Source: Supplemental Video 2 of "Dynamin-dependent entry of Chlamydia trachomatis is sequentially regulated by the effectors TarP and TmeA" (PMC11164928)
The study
The authors film bacteria (elementary bodies, the infectious form) meeting cultured cells, and test what the host GTPase dynamin 2 and two secreted bacterial effectors, TarP and TmeA, do during entry.

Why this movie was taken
To compare host actin around bacteria lacking TmeA (ΔTmeA, labelled dTmeA) with and without 40 µM Ryngo 1-23, a small molecule that stimulates dynamin oligomerization. Live Cos7 cells (monkey kidney, fibroblast-like) express mRuby-LifeAct, which marks actin filaments (red); bacteria are green. Six separate fields: three Mock (no Ryngo) on top, three Ryngo 1-23 below. Spinning disk confocal, 60x objective, one image every 20 s; recordings lasted 30 min, but the file has only about 33 frames, so it probably shows an excerpt. The fields are shifted in time to a common reference point for comparison. No clock or scale bar is visible in the first and last frames.

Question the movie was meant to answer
How do the actin signal and the bacterial signal at each site change over time, and do they differ between Mock and Ryngo 1-23?

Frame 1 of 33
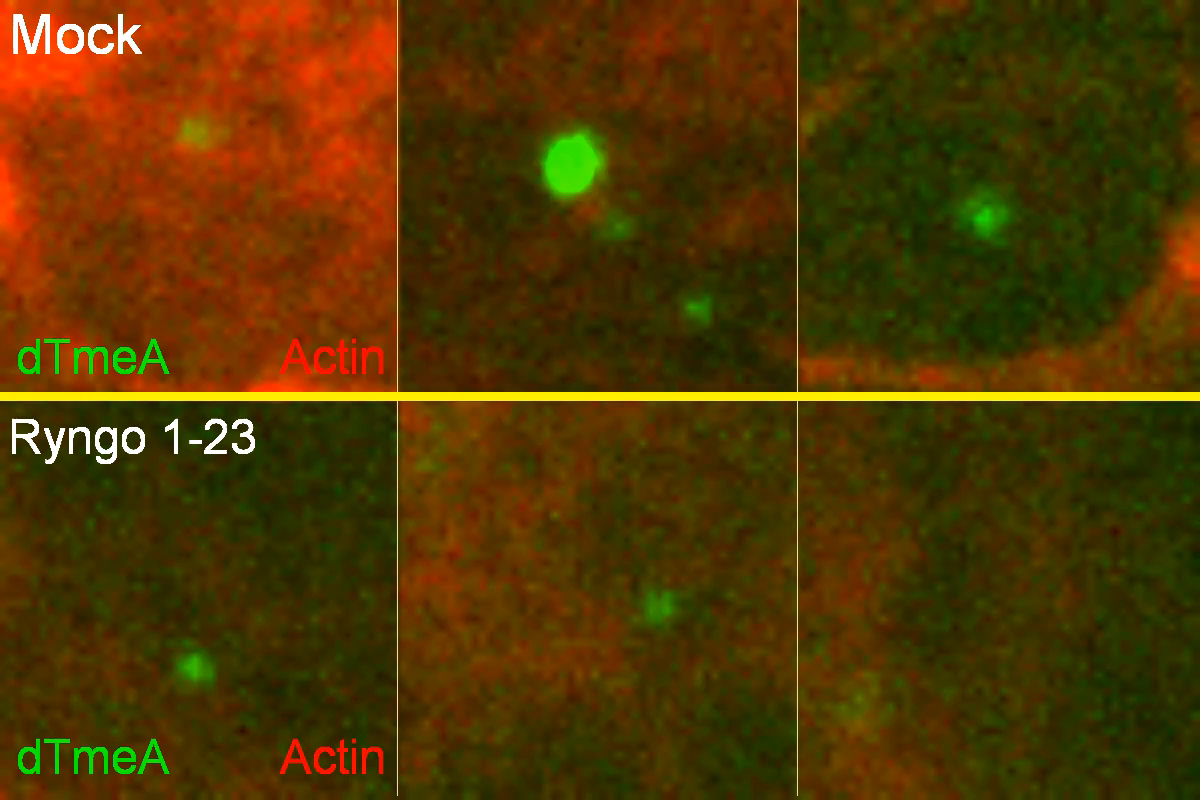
Chlamydia elementary bodies are at or near the surface of Cos7 cells, and none has yet gathered a distinct actin patch. In other work, an attached elementary body uses its type III secretion needle to inject effectors that turn a normally non-phagocytic cell into one that engulfs it. TarP nucleates actin and signals through Rac and WAVE to Arp2/3, while TmeA activates N-WASP, also feeding Arp2/3. The resulting branched actin reshapes the membrane around the bacterium, and dynamin 2, which oligomerizes around membrane necks and also interacts with actin, is thought to help close and release the vesicle. These bacteria lack TmeA, so TarP must drive recruitment largely alone; Ryngo 1-23 asks whether forcing dynamin assembly changes the actin response or entry.

For now LifeAct reports only the cells' own actin: a diffuse background, dense in the first Mock cell, and an actin-rich band bordering an actin-poor area around the third Mock bacterium. Most bacteria are small, dim spots. The much larger, brighter body in the second Mock field is probably a clump, and the third Ryngo field shows at most a faint trace, perhaps a bacterium not yet landed or out of focus. Attachment versus internalization cannot be distinguished here.

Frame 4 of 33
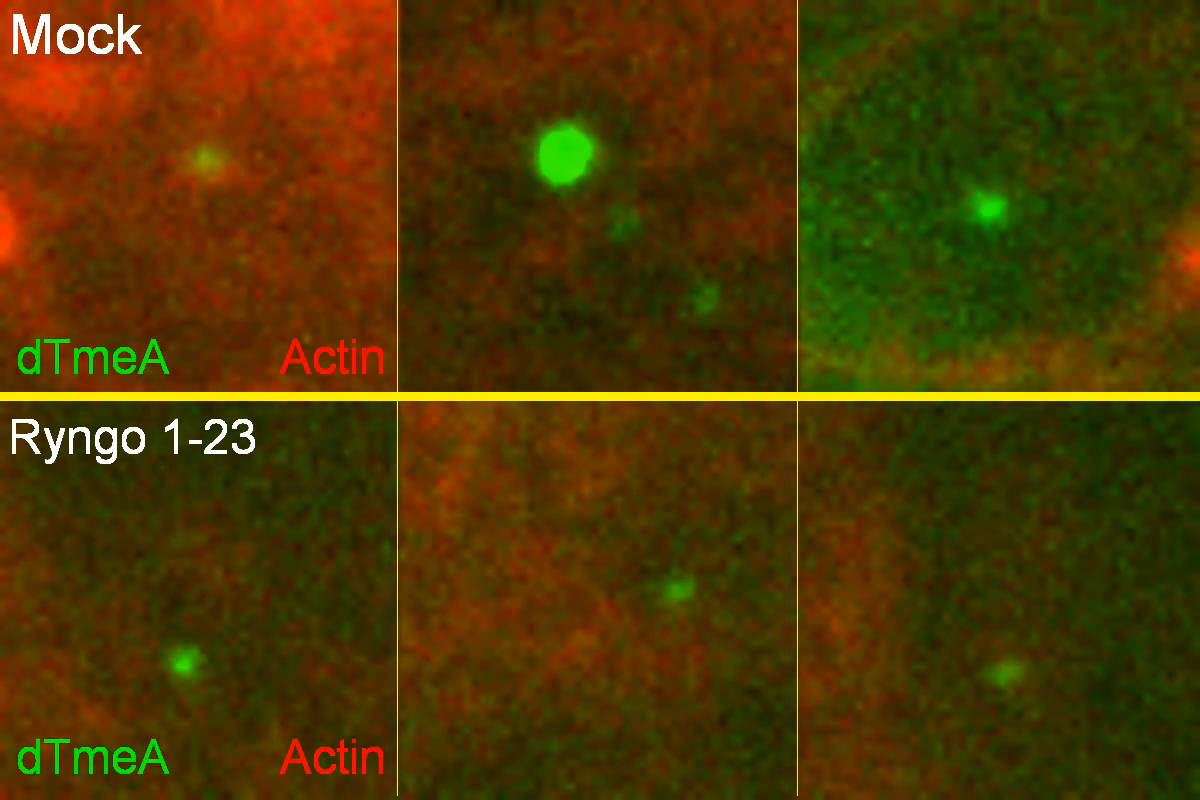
The bacteria are still in the landing and attachment stage: after about a minute, no host cell has built a lasting actin patch around one. The clearest event is in the third Ryngo field, where an elementary body appears by the next time point and then stays almost in place, as expected if it has just settled on the cell and bound. Drift into the focal plane would look similar. The faint trace noted there earlier lay elsewhere and was probably not this stationary bacterium.

The other bacteria shift only slightly, consistent with being tethered. In the first Mock cell, LifeAct overlaps the bacterium and brightened briefly beside it, but this is no larger than the fluctuation of that cell's dense cortical actin, so it is not yet recruitment. This lag is plausible if effectors must first be injected and TarP must then activate nucleation without TmeA's N-WASP input. Mock and Ryngo cells cannot yet be told apart.

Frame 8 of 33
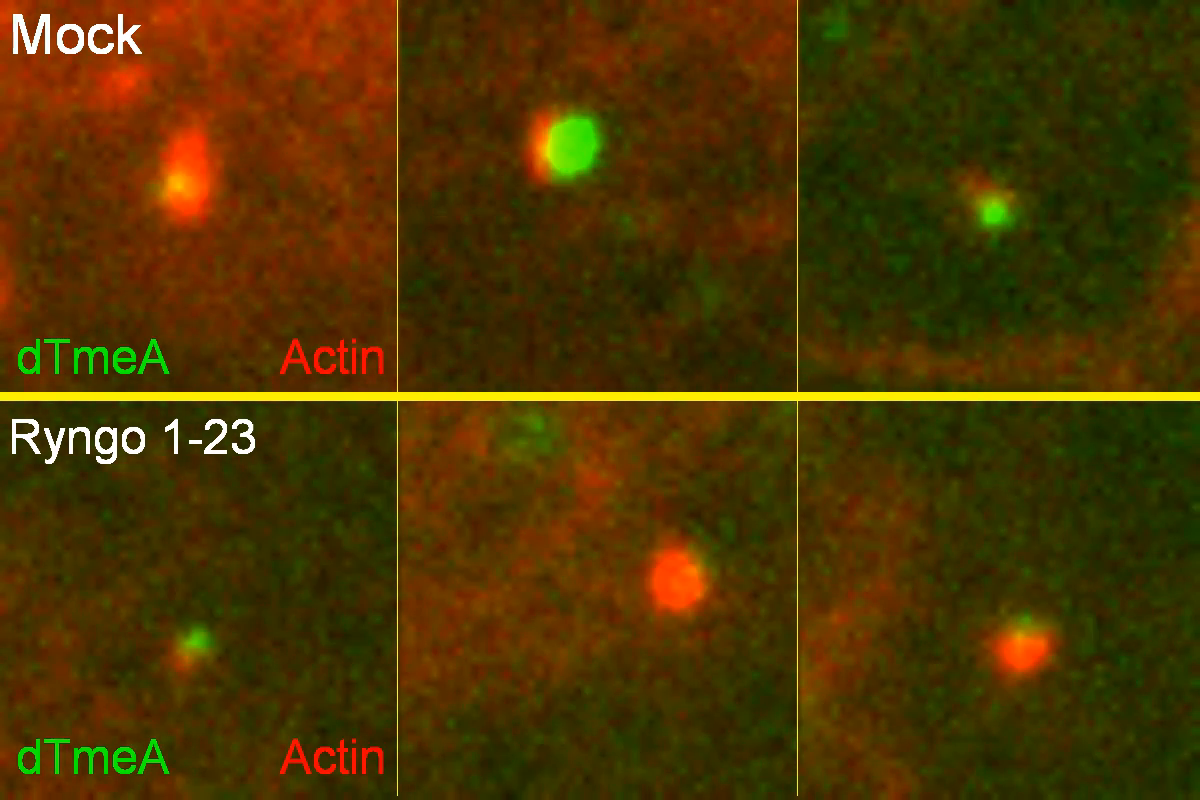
The host cells now assemble actin at the bacterial contact sites, so ΔTmeA bacteria can still trigger recruitment, probably through TarP and Arp2/3. The onset is abrupt: the first Mock bacterium and the third Ryngo bacterium go from little or no extra LifeAct to an intense patch within 20 to 40 s, and the second Ryngo patch jumps from faint to intense in one 20 s interval. Such speed suggests branching that feeds on itself once nucleators are active. The second Mock clump has already passed its first burst: LifeAct rose from nothing to a broad, intense patch 20 s ago and has since lost about half its signal, leaving a crescent to one side. Filament turnover is therefore as fast as assembly, even without the drug. The dim bodies beside that clump gather no actin, so the response is local.

The near-simultaneous onset comes from the time alignment, so my earlier reading of the lag as injection time is unsafe. Two Ryngo patches are large and compact and the first is weak, but Mock also spans strong to faint. Where actin overlies the second Ryngo bacterium, its weak signal does not show uptake.

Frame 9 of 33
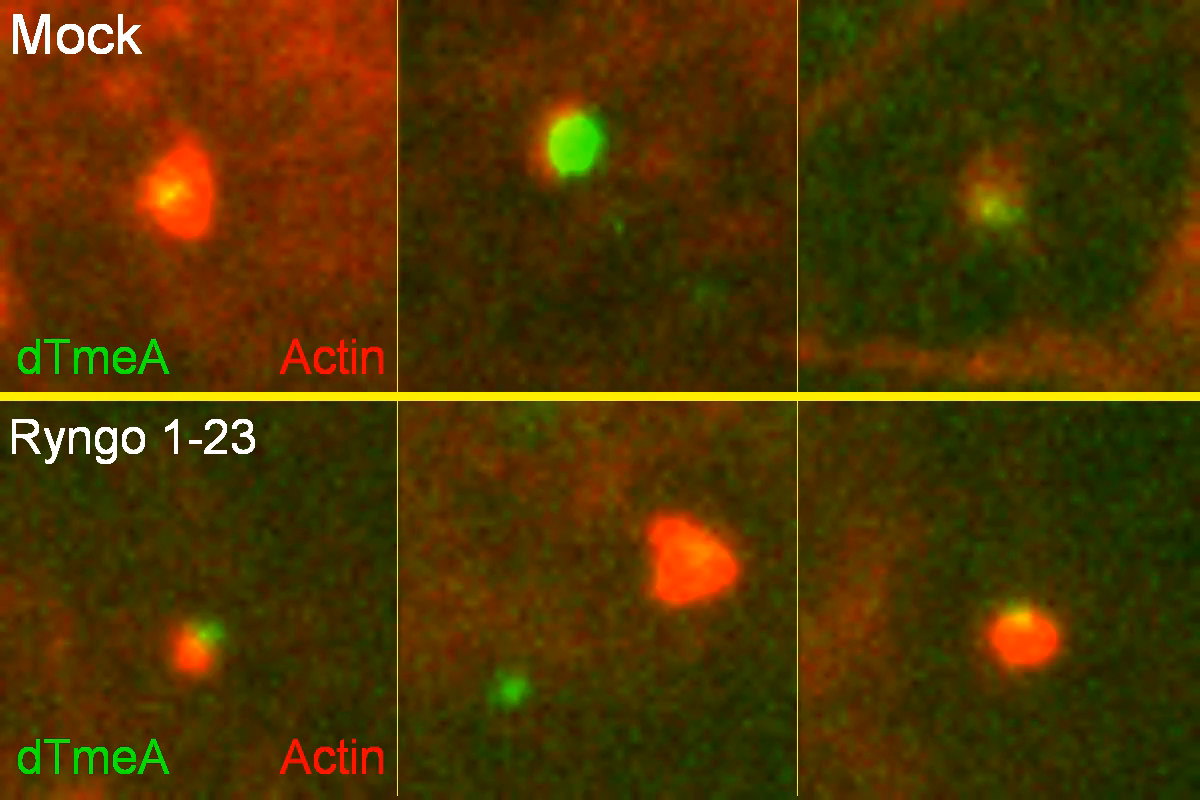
The host cells are still polymerizing actin at most entry sites. All three Ryngo cells add actin within 20 s: the first patch, weak until now, becomes bright and compact, the third enlarges beneath its bacterium, and the second spreads into a broad, lobed patch. Those lobes suggest branched networks pushing membrane outward, as in the enlarged microvilli described for Chlamydia entry (PMC12203932), though one optical plane cannot show this.

Among Mock cells, the first patch also grows and extends around its bacterium. The third more than doubles its LifeAct even as its bacterium becomes hazier; the haze may be a focus shift, but that would not add actin, so this weaker site is recruiting too. The actin beside the second clump becomes less intense but spreads over a larger area, so its total hardly changes, and filaments there are being rearranged rather than simply lost.

Another bacterium appears in the second Ryngo field without an actin patch, so Ryngo alone does not trigger instant recruitment. The brightest patches are saturated, so their peak actin cannot be ranked, and one interval cannot establish a drug effect.

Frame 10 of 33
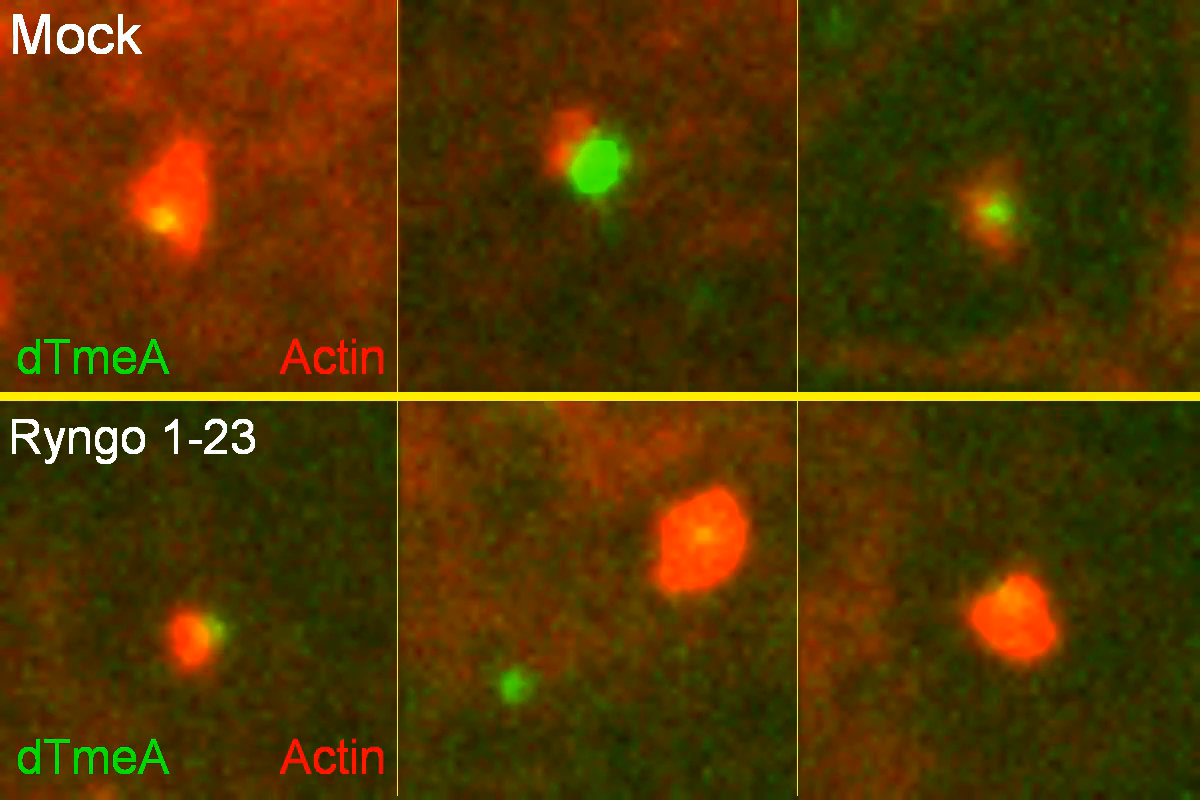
The host cells are still enlarging the actin they have built at every original site. Around the third Ryngo bacterium, LifeAct grows by more than half and becomes lobed, and the bacterial signal, at the patch edge 20 s ago, is now largely overlain. The second Ryngo patch enlarges further and rounds up around a central bacterial trace that is sharper than before. The first adds about half as much again. All fit branched networks growing around the bacterium, probably as membrane folds or a cup, but saturated actin can mask the bacterial signal, so uptake is not shown. The neighbouring bacterium in the second field still recruits none.

Mock sites grow as well. The first patch stretches and enlarges slightly while its bacterium shifts toward one edge. The third gains about 40% more LifeAct as its bacterium sharpens, so recruitment there is real, not only a change of focus. The second clump shifts partly off its actin, which follows less far and loses nothing, so contact and network are only loosely coupled. Patches look larger in two Ryngo cells, but Mock 1 overlaps that range.

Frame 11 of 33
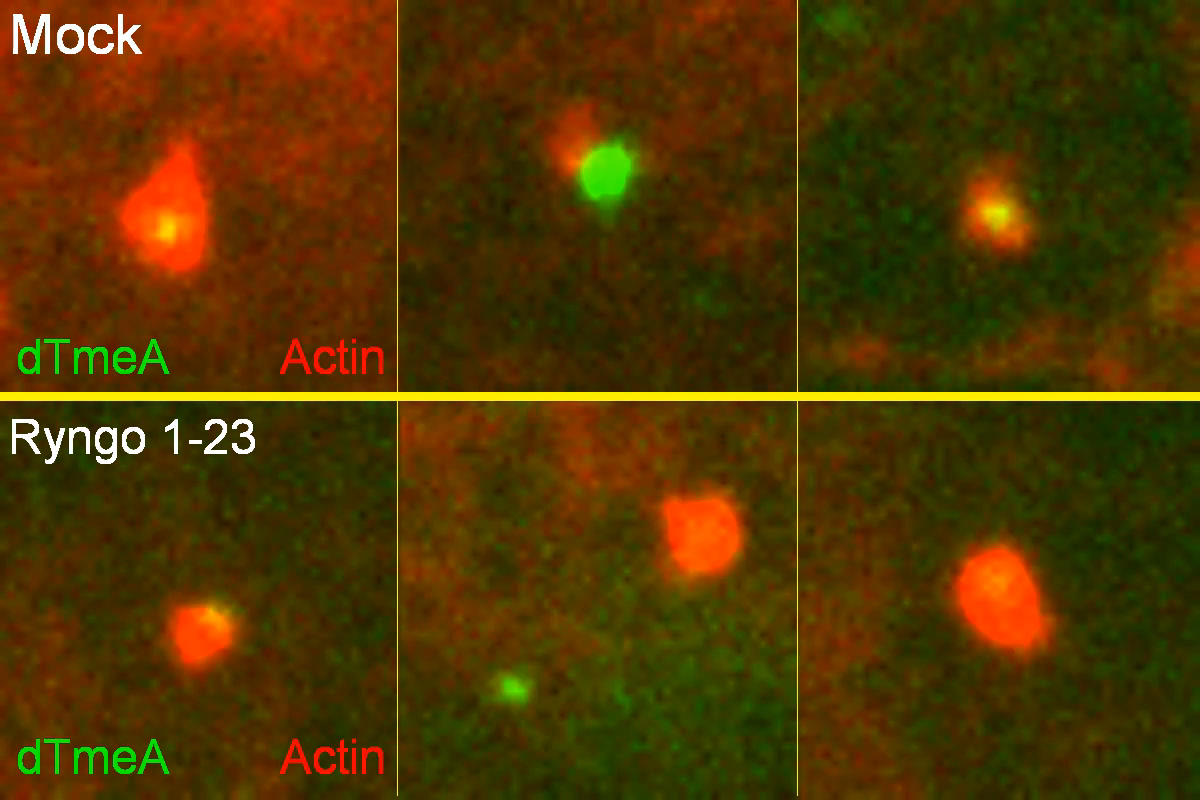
The host cells are closing actin in around several bacteria, and only one site has begun to lose it. In the first Mock cell, LifeAct now surrounds a bacterium that sat near the patch edge 20 s ago. In the third, actin brightens by about two thirds over the bacterium itself and becomes more compact. In the first Ryngo cell, actin extends over the bacterium at its side, and the third exchanges its lobes for a smooth oval that holds about a quarter more actin. A cup or membrane folds rising around the bacterium would produce this, though overlap in one plane does not show uptake.

The second Ryngo site is ahead of the others. Its LifeAct drops by about a fifth and its central bacterial trace falls by roughly two thirds, close to background. The remaining diffuse signal there follows the actin outline and is probably bleed-through. The bacterium may have moved inward or left the plane as actin began to turn over, probably with help from cofilin. Shrinkage this early shows that Ryngo need not lock actin in place.

The actin beside the second Mock clump persists unchanged although the clump no longer covers it. Mock and Ryngo sites show no clear drug difference in timing yet.

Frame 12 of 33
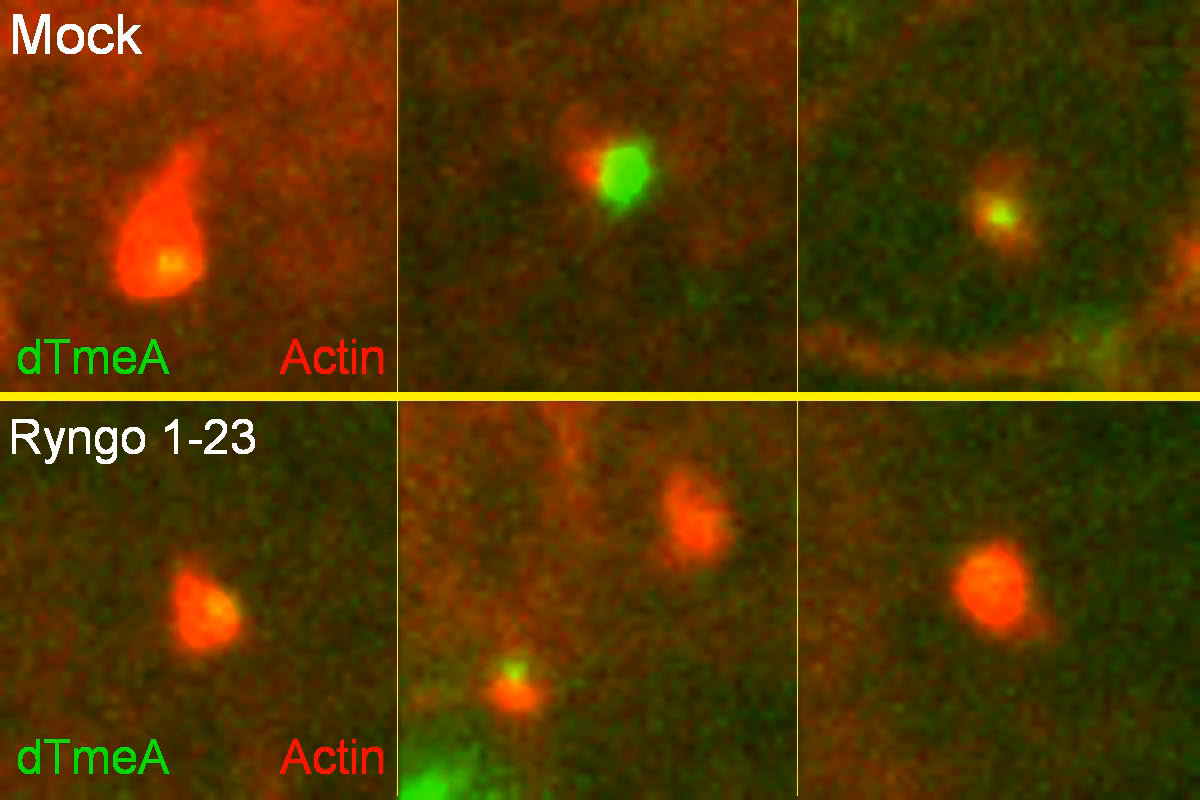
The second Ryngo cell is running two entry sites at different stages. The neighbouring bacterium, bare of actin since it appeared about a minute ago, gains a bright LifeAct patch against one side within 20 s. The movie's alignment was probably set on the first site, so this lag of roughly 40 to 80 s is more informative than the shared onset, although the bacterium may have bound earlier out of focus. The cell's first patch meanwhile dims and becomes uneven. Simultaneous gain and loss suggests each bacterium controls actin locally, probably through its own TarP. A large bacterial mass arriving nearby has no clear patch.

The third Ryngo patch shrinks to a rounder body with a faint tail, while the first grows over its bacterium. In Mock, the first patch draws out into a teardrop with the bacterium at its blunt end, perhaps a membrane fold, and actin fades around the third. Turnover therefore begins in both conditions, but uptake remains unproven.

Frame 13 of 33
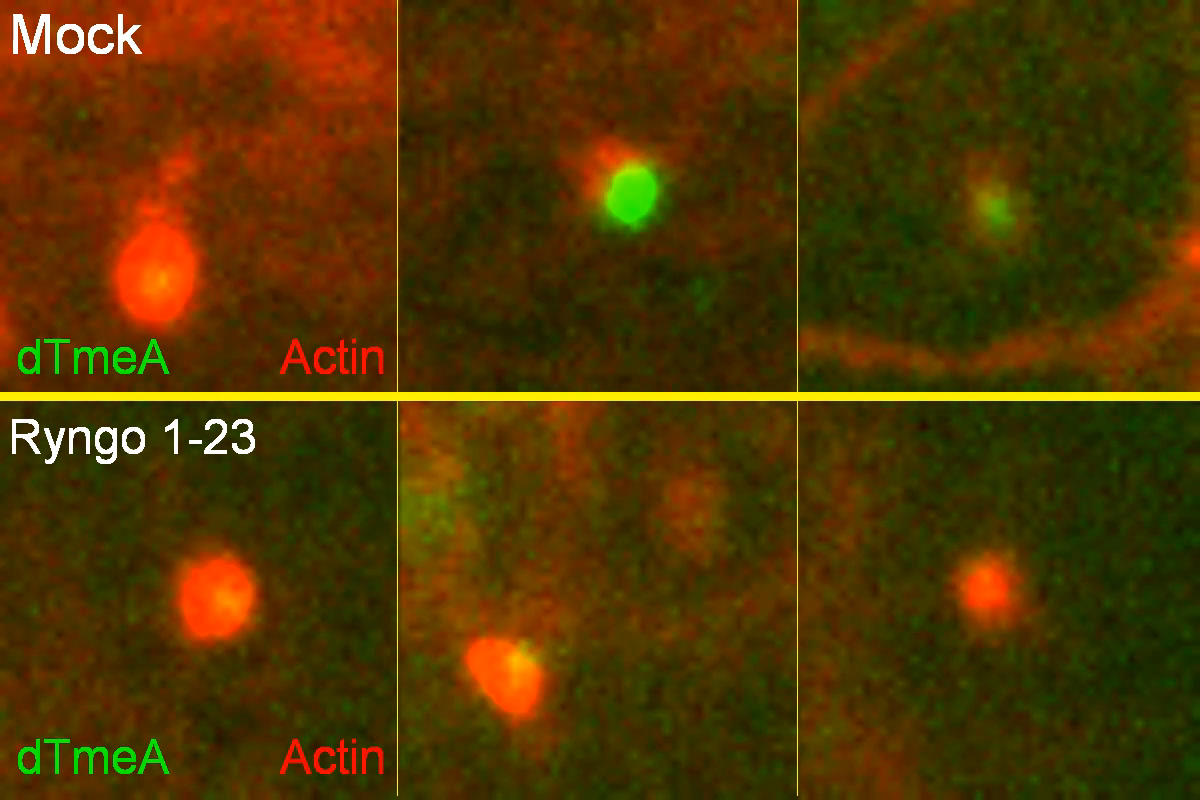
The second Ryngo cell has largely dismantled its first actin patch while its newer one is still growing. LifeAct at the first site falls to a faint haze, about 100 s after its sharp onset, whereas at the neighbouring site actin more than doubles and closes over most of its bacterium. Because that new patch stays crisp, general defocus or bleaching is an unlikely cause. Arp2/3 activation has probably stopped at the older site, letting debranching and cofilin-driven severing win. The third Ryngo patch also shrinks and dims, but the first becomes rounder around its bacterium, so Ryngo does not impose one lifetime.

The first Mock cell retracts its teardrop into a compact oval with the bacterium near the centre, leaving a thin, broken actin tail, probably a collapsing fold. Actin persists beside the second clump. In the third, bacterium and actin fade together while a nearby actin band sharpens, suggesting an axial shift rather than disassembly alone. Actin loss could follow uptake or a failed attempt.

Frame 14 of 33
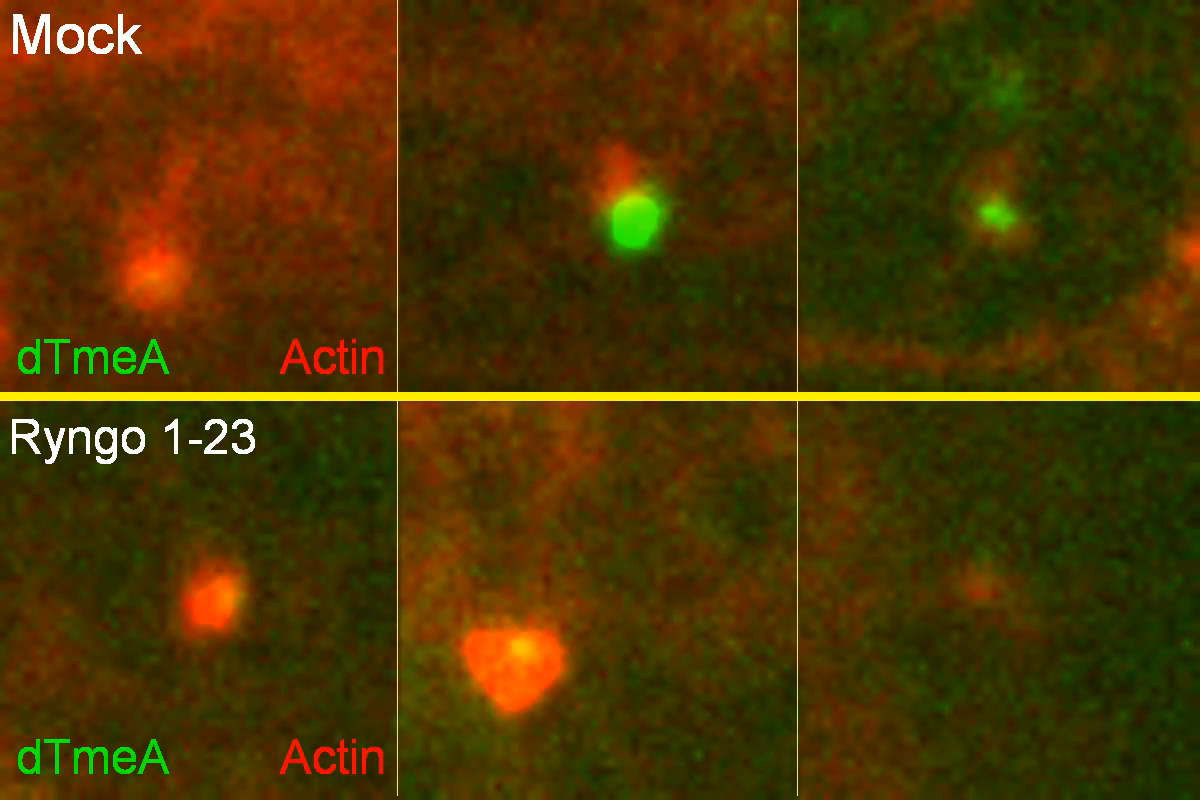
The host cells have switched to rapid actin disassembly at three of the older sites, about two minutes after the shared onset. The first Mock patch loses roughly two thirds of its LifeAct in 20 s and shrinks to a smaller spot with a fading tail, the first Ryngo patch shrinks and dims around its bacterium, and the third Ryngo patch loses nearly 90% and almost vanishes. Collapse is abrupt in both conditions, probably because nucleation stops while debranching and severing continue.

No distinct bacterium emerges at the third Ryngo site as its actin clears, so masking alone no longer explains the missing signal. The bacterium may have left the focal plane, inward or by detaching. The first Mock bacterium has also dimmed, to about half its starting signal, so this loss is not special to Ryngo.

In the second Ryngo cell, the younger patch still expands, now broad and enclosing its bacterium, so age at each site governs loss better than the drug does. The second Mock clump shifts away while a narrow actin patch persists, still touching it. The third Mock bacterium sharpens to its earlier brightness, so a focus shift did contribute to its haziness, but its actin stays low, so disassembly there is real.

